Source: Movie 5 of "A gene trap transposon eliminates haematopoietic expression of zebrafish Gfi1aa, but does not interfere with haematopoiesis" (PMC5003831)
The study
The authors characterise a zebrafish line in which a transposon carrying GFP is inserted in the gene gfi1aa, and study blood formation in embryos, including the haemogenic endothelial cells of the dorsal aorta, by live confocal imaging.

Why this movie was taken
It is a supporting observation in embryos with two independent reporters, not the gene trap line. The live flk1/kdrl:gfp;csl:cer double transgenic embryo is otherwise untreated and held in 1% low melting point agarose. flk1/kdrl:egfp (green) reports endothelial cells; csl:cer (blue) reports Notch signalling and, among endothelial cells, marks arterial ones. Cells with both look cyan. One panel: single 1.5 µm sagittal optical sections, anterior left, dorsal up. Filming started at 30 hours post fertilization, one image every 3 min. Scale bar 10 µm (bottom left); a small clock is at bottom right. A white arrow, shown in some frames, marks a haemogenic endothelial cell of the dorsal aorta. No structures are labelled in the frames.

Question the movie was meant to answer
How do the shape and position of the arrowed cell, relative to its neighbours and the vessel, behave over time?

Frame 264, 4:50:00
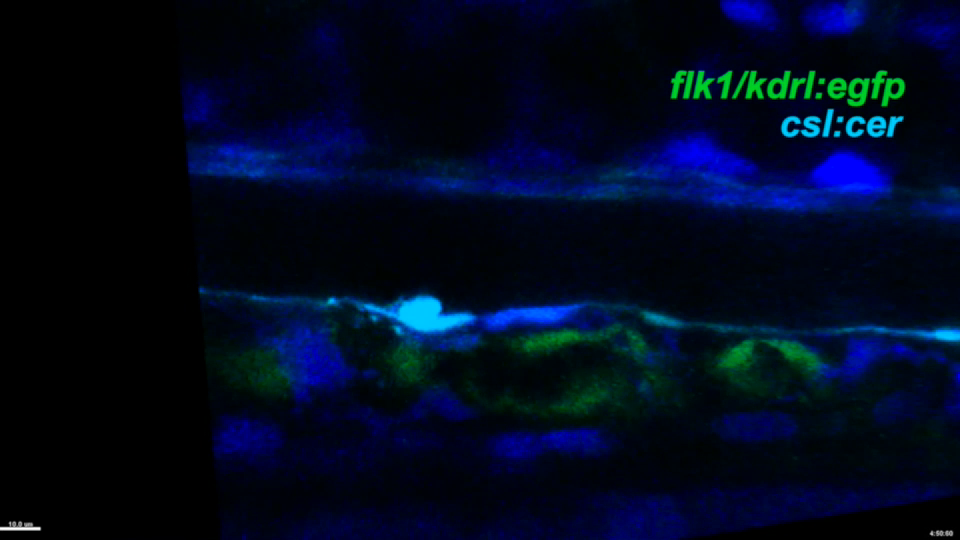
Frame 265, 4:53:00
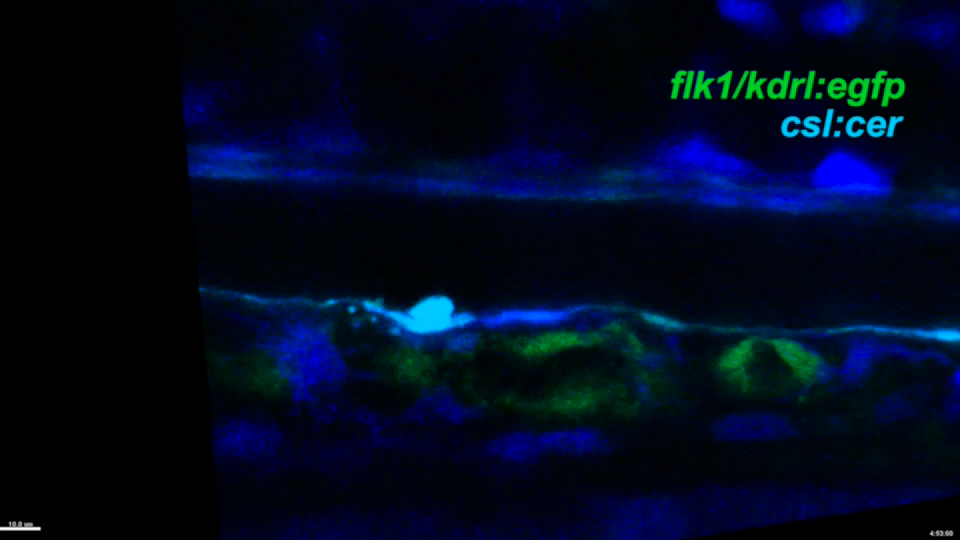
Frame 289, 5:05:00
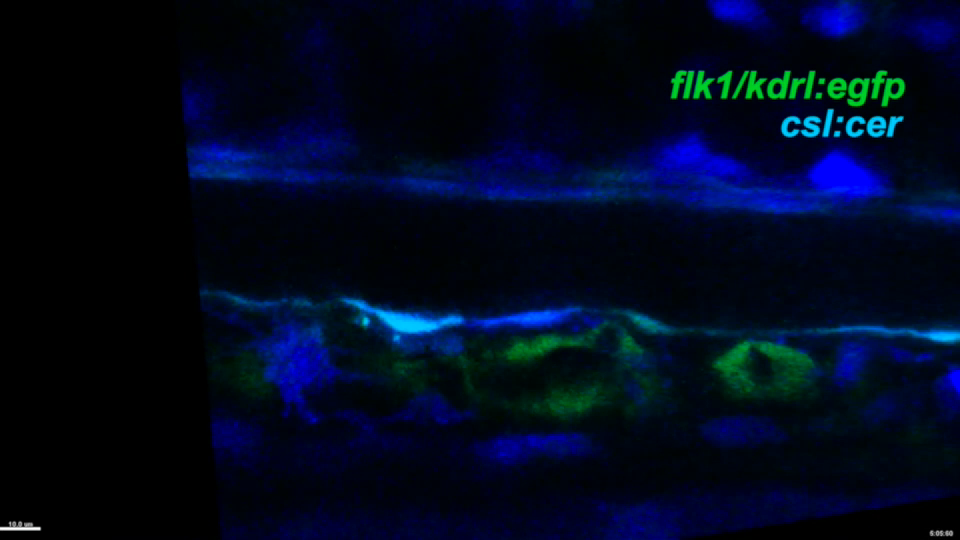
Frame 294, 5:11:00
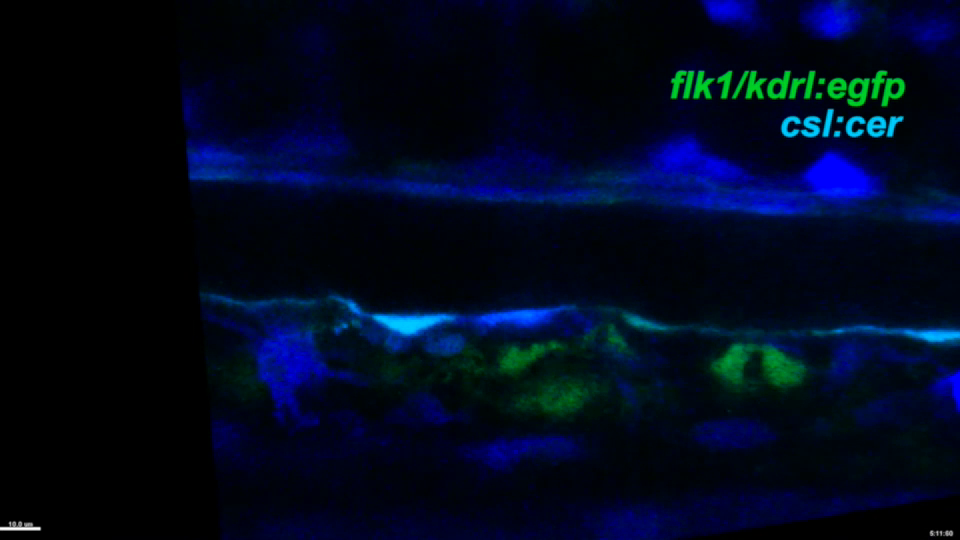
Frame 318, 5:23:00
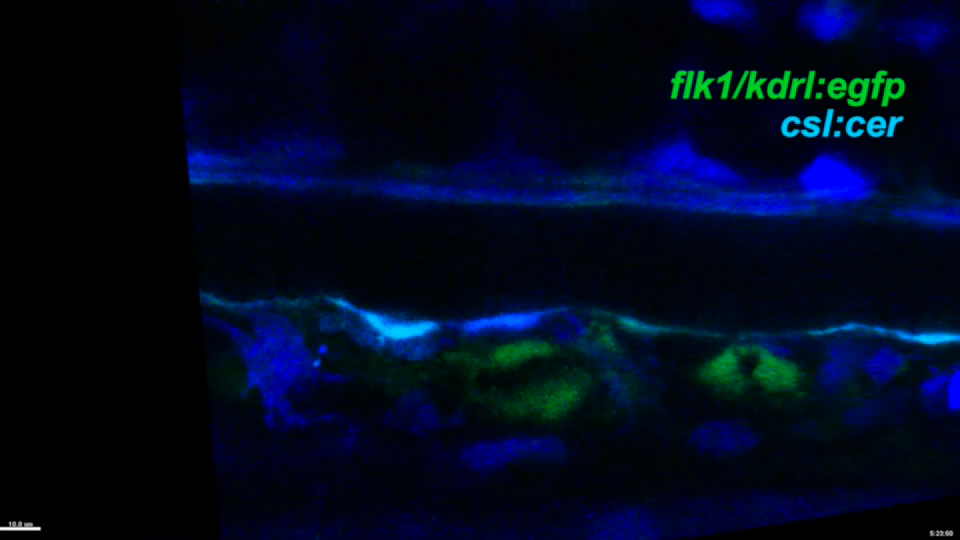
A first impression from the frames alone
Beads shed under the departing cell end up beside a csl:cer-positive cell that becomes more branched. Seen: double-positive beads appear beneath the bulging cell's base, scatter, and by about 5:17 two lie beside a csl:cer-positive cell that looks more stellate, with longer processes, than before the release. The beads then appear as one short rod. Inference: the neighbouring cell could be collecting membrane debris, which would make it a macrophage or a stromal cell acting as a scavenger. A Notch-reporter-positive cell clearing debris at an emergence site is not explained by the background. Uptake is not visible, and a changed slice could also reveal more branches.

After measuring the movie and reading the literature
Beads below a departing cell; green later fades
In one movied cell exit, small two-colour fragments appear beneath the bulging blood-forming cell and two bright dots later sit beside a neighbouring cell and turn from cyan towards blue, but whether any cell swallows them cannot be told and the neighbour was already branched beforehand.

Tests that came out against the idea come first. The stellate csl:cer cell did not become branched because of the release: it was as irregular before the bulge (solidity 0.52, five processes at frame 228) as in nearly every image after it, and its area had risen for 30 images beforehand while nearby tissue faded, suggesting a moving plane. Nor can the two dots seen beside it be traced as a pair to the beads under the aorta: one bead cluster stays at the floor after the dots appear. No dot is ever seen inside the cell.

What is seen, in one event in one embryo, is still worth noting. As the arrowed haemogenic cell bulges into the aorta, a protrusion beneath its base (231-239) is followed by separate dots carrying both reporters (green 156 over 37 background). They spread 10-15 um under the floor. Their source is the bulging cell or the small cyan neighbour that disappears at the same time. Later, in the last four images, two bright dots lie within about 2 um of the stellate cell's edge.

These dots change colour. Thirteen bead measurements up to 304 gave green-to-blue ratios of 0.40-0.96. The two dots fall from 0.77 and 0.53 to 0.27 and 0.10 by the last image, while other cyan tissue stays near 0.5 and the posterior floor near 0.6. A swallowed fragment in an acid compartment would do this, since EGFP is quenched before Cerulean (established knowledge). But blue is near clipping, and 26 of 101 bright compact blue spots in the movie are also nearly blue-only, so replacement by a csl:cer-only object is possible; none of the others is as bright.

I put uptake by some cell at 35% and by the stellate cell at 10%; an unlabelled macrophage is the likelier holder. Uptake, acidity and cell identity are untested and need z-stacks every 20-30 s, mpeg1 and stromal reporters, and a lysosomal dye.

The source text passages, Figure 1 and supplement legends do not mention the dots. Three other movies show no repeat, but none is a proper test. The nearest opened paper, PMC9524573, shows macrophages taking pieces of blood stem cells in the caudal tissue; PMC6105311 shows sub-aortic fragments, mostly in perturbed embryos. What remains new is this single instance beneath an apically bulging cell.

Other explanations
1) Extracellular fragments beside the cell, drifting or changing plane: about 30%. For: no overlap with labelled cytoplasm; a bead remains at the floor. Against: green falls while blue is kept.
2) The late blue dots are different objects, such as tips of the stellate cell or other csl:cer-only structures, replacing cyan beads: about 30%. For: broken identity, abrupt change at 308, upper dot 0.10 close to stellate core about 0.04, and 26 of 101 compact blue spots elsewhere are blue-only. Against: none of the other spots is as bright; blue 245-255 exceeds the cell body's maximum (216-226); the lower dot passes through intermediate values.
3) Defocus, bleaching or clipping alone: about 5%. Defocus would dim both channels; controls are stable; but blue clipping could hide a blue loss and exaggerate the selectivity.
4) The cell bursts rather than leaves: cannot be excluded; the bulge vanishes between two images (270-275) and entry into the flow is not seen.
5) The stellate cell is itself a macrophage: about 10%; no marker. It stays in the same place with long processes for about 2.5 h.

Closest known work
Nearest opened: PMC9524573 (passages). Macrophages take small portions of fluorescent material from living blood stem cells or engulf them. Same: fragments of nascent blood stem cells. Differs: caudal haematopoietic tissue at 56-106 hpf with labelled macrophages. PMC6105311 (passages): sub-aortic fragments attributed to cell bursting, mainly in perturbed embryos. Same: fragments beneath the aortic floor; differs: perturbation, no clearing neighbour in the passages read. PMC11136496 (passages): two emergence types and intracellular vesicles; no shed beads found in those passages. Abstracts only, not opened: PMC9977867 and PMC7646439-like stromal leads were not used as evidence except PMC9977867 and PMC7644104 (sclerotome-derived stroma and perivascular fibroblasts) and PMC7446839 (non-professional phagocytes). Left as new: beads under one apically bulging cell in an otherwise untreated embryo, and two dots whose green fades near a csl:cer-positive cell.

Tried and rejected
First segmentation locked on to the lower stromal streak and was discarded. Blue-channel spot finding was swamped by cell texture. My own idea that both beads jumped together 8-9 um on one carrier was dropped: one floor cluster stays behind. My argument that the number of beads is conserved was dropped for the same reason. The null scan shows blue-only spots are not rare (26 of 101), which lowered the acidification estimate from 50% to 35%. Displacements are not drift-corrected.

